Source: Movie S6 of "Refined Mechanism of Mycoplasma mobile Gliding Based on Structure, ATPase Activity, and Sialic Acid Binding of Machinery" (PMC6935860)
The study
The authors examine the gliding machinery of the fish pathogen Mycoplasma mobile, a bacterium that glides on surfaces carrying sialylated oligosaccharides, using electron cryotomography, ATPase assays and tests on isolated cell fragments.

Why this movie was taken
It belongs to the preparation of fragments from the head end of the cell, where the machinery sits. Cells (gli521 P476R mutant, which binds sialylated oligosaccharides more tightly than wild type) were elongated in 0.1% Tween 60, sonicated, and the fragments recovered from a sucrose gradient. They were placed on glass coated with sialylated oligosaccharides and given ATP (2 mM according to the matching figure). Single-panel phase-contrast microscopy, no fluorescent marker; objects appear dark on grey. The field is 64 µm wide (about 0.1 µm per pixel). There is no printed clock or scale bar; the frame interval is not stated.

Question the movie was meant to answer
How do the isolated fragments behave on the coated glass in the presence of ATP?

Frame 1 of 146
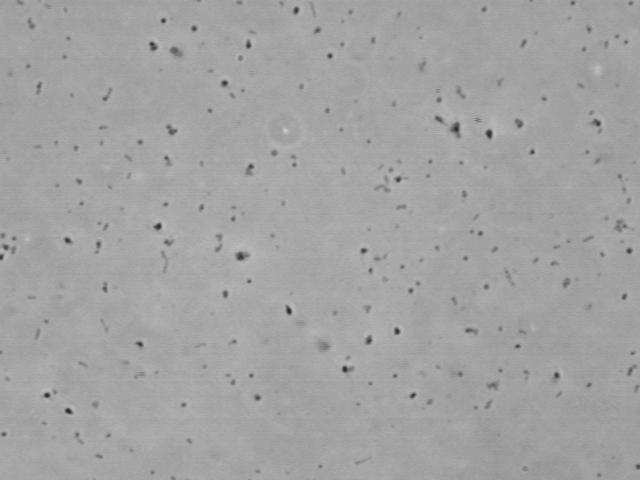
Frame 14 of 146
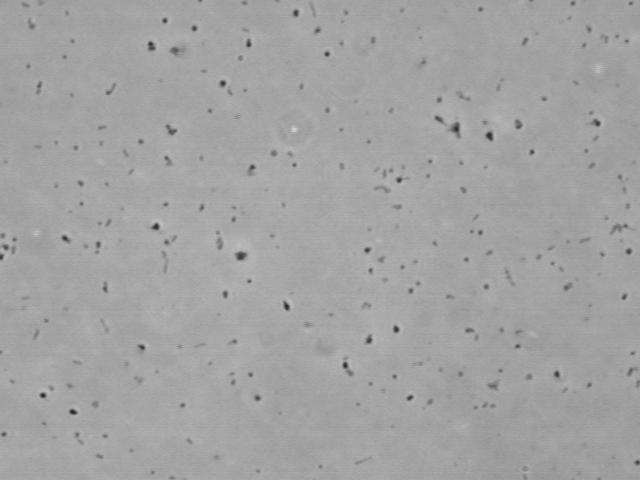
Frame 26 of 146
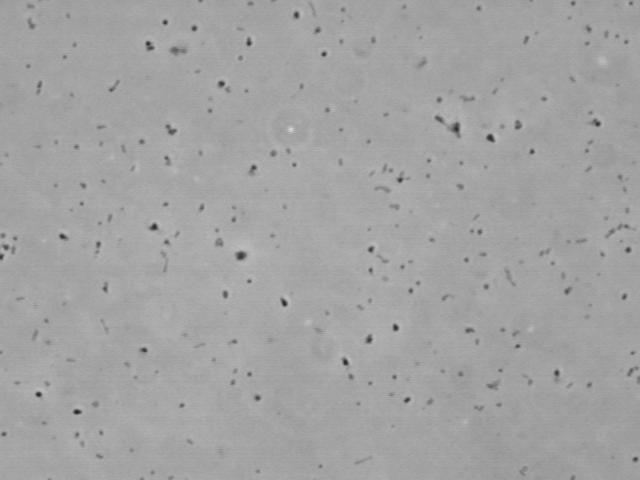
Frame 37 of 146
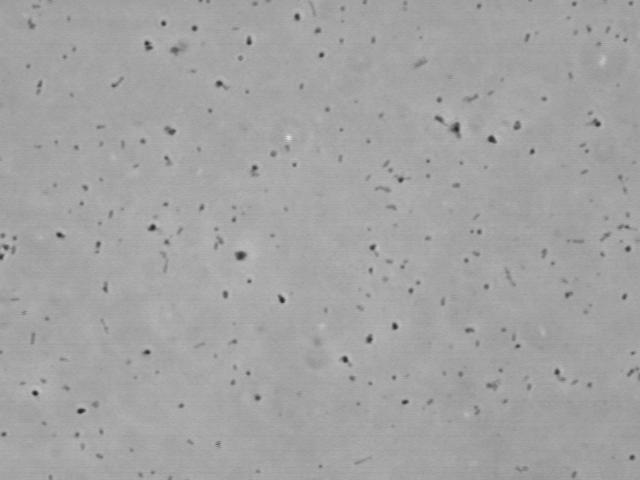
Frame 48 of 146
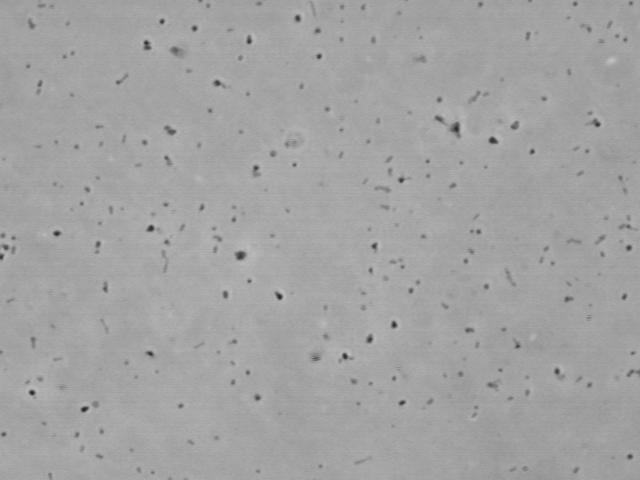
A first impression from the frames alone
Dark gliding pieces turn preferentially counterclockwise as displayed, opposite to intact cells of the same mutant. Seen: the tapered body swings from climbing to travelling sideways, the tailed mover bends the same way, and the lower-left mover makes almost a U-turn in that sense. My earlier count of dark movers was 12 counterclockwise to 4 clockwise, while pale movers were mixed and intact cells in the companion recording turned mostly clockwise. Inference: path curvature may come from the arrangement of legs and motor chains round the head, so breaking the cell could change which legs touch the glass and rotate the pull off-axis. The sample is small and either image may be mirrored.

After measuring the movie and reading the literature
Dark pieces turn left; opposite handedness unproven
In one movie, 11 of 14 clearly turning dark pieces of a fish bacterium curve counterclockwise, opposite to whole cells in a second movie, but the sample is small and the contrast disappears if one of the two movies is mirrored, which nothing in the files rules out.

Mycoplasma mobile glides narrow end first. The reader proposed that dark pieces of broken cells turn counterclockwise while whole cells turn clockwise, and that breaking the cell changes the steering. The deciding test, a shared image orientation for the two movies, cannot be made from these files.

I tracked both movies automatically. Movie S6 does not drift or skip. Of 17 dark tracks, 14 turned by more than 30 degrees: 11 counterclockwise, 3 clockwise (p=0.057). The three movers named by the reader are among the 11. Removing six doubtful tracks leaves 8 against 1. The lean is therefore visible, but small. It weakens at the highest darkness cut-offs, does not scale with darkness, and does not separate dark from pale pieces once path lengths are matched. Whole cells in Movie S1 turn clockwise as displayed in 155 tracks against 39, by about 9 degrees per micrometre.

So the displayed contrast is seen, but its meaning depends on a mirror. A later paper from the same group gives the turning of M. mobile as leftward, about 8.5 degrees per micrometre. S1 has that magnitude and the opposite sign. If S1 is mirrored, the dark pieces match whole cells (14 of 17 against 166 of 216, p=0.77), and they look cell-like in mass and narrow front. I put this at 45%, and chance at 35%. One result speaks against the mirror: well-tracked pale pieces lean clockwise, 18 to 11, nearer to S1 as displayed than to its mirror. A true reversal caused by breakage, 12%, is not supported: pale pieces, the better match to isolated heads, show no reversal, and no leg placement was seen.

The pale pieces as a group turn 29 clockwise to 33 counterclockwise, less one-sided than whole cells with or without mirroring (p=1.4e-6 and 1.1e-4), while 34 of 39 keep one sense along their own path. This might mean that each head steers with its own bias. But the best-tracked pale pieces differ only marginally from whole cells, neighbouring brightness bins disagree (4 to 16 and 17 to 9), and the mean-turn interval includes the whole-cell value for long paths. Tethered permeabilized ghosts are already known to rotate 56% to 44%.

In the passages and figures examined, the source paper does not count turning sense; its Fig. 4A traces curve both ways. The primary study of turning direction could not be opened. Whole cells and heads in one chamber, with an asymmetric mark in view, would settle the question.

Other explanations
1. Chance or choice of subset (about 35%). For: 14 turning tracks from one field, p=0.057, a post hoc darkness split, no correlation with darkness, and no significant dark-pale difference once path lengths are matched. The sign also flips between two neighbouring pale bins (4/16 and 17/9). Against: the reader's 12:4 was reproduced by an independent tracker (same objects, so not new data), and the lean survives removal of doubtful tracks, 1 / 8. 
2. True reversal in dark pieces from changed leg contact, the reader's idea (about 12%). For: 3/11 versus 155/39 as displayed, p=1.2e-5. Against: one image flip abolishes it; pale pieces, the better match to isolated heads, show no reversal (29/33; 18/11 when strictly tracked); S1 as displayed itself conflicts with the published left turn. No leg placement was observed. 
3. The P476R mutant turns right when whole (about 5%). It would explain S1 without a mirror. Untested: no wild-type movie here. 
4. Collisions or tails as the main cause (about 3%). Some dark pieces touch neighbours, but without them the count is 1 / 8. 
Drift and frame faults were excluded.

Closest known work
Nearest opened: PMC8262943 (passages), which reports as earlier work a leftward change of about 8.5 deg per um (citing Morio et al. 2016) and links it tentatively to rightward particle movement or a 4.6 deg chain tilt. Same: handed turning of the size measured in S1 and the idea that machinery layout causes it. Differs: whole cells, no fragments. Left as new: only the counts of turning sense in fragments. 
- PMC4751794, Morio et al. 2016, 'Gliding Direction of Mycoplasma mobile': primary source, not in the open collection, not read. I recall an abstract with 77% left, helical units proposed, ghosts straighter; a lead only. 
- PMC6068192 (opened): tethered permeabilized ghosts rotate 56% CW / 44% CCW (n=150). Same: little handedness once the cell is permeabilized. Differs: tethered Triton ghosts. 
- PMC8406192, PMC11864180 (opened by keyword): no passage on turning bias found. 
- PMC4937208 (abstract only): directed leg binding.

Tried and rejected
- Loose filters gave 49 / 50 for all fragments but admitted Brownian and broken tracks; stricter: 32 / 44. 
- My first claim that pale heads have lost handedness was weakened by strict tracking (18 / 11) and by disagreement between brightness bins. 
- Dependence on darkness: none. Matched-path dark versus pale: not significant at >30 deg, and without threshold only when short paths are kept. 
- Quadrants: none biased in fragments; intact CW in all four. 
- Matching Fig. 4A to S6 to calibrate orientation failed. 
- Time reversal disfavoured by body shape. 
- Checks (part-way) and 16 ended in script errors; rerun in a check.

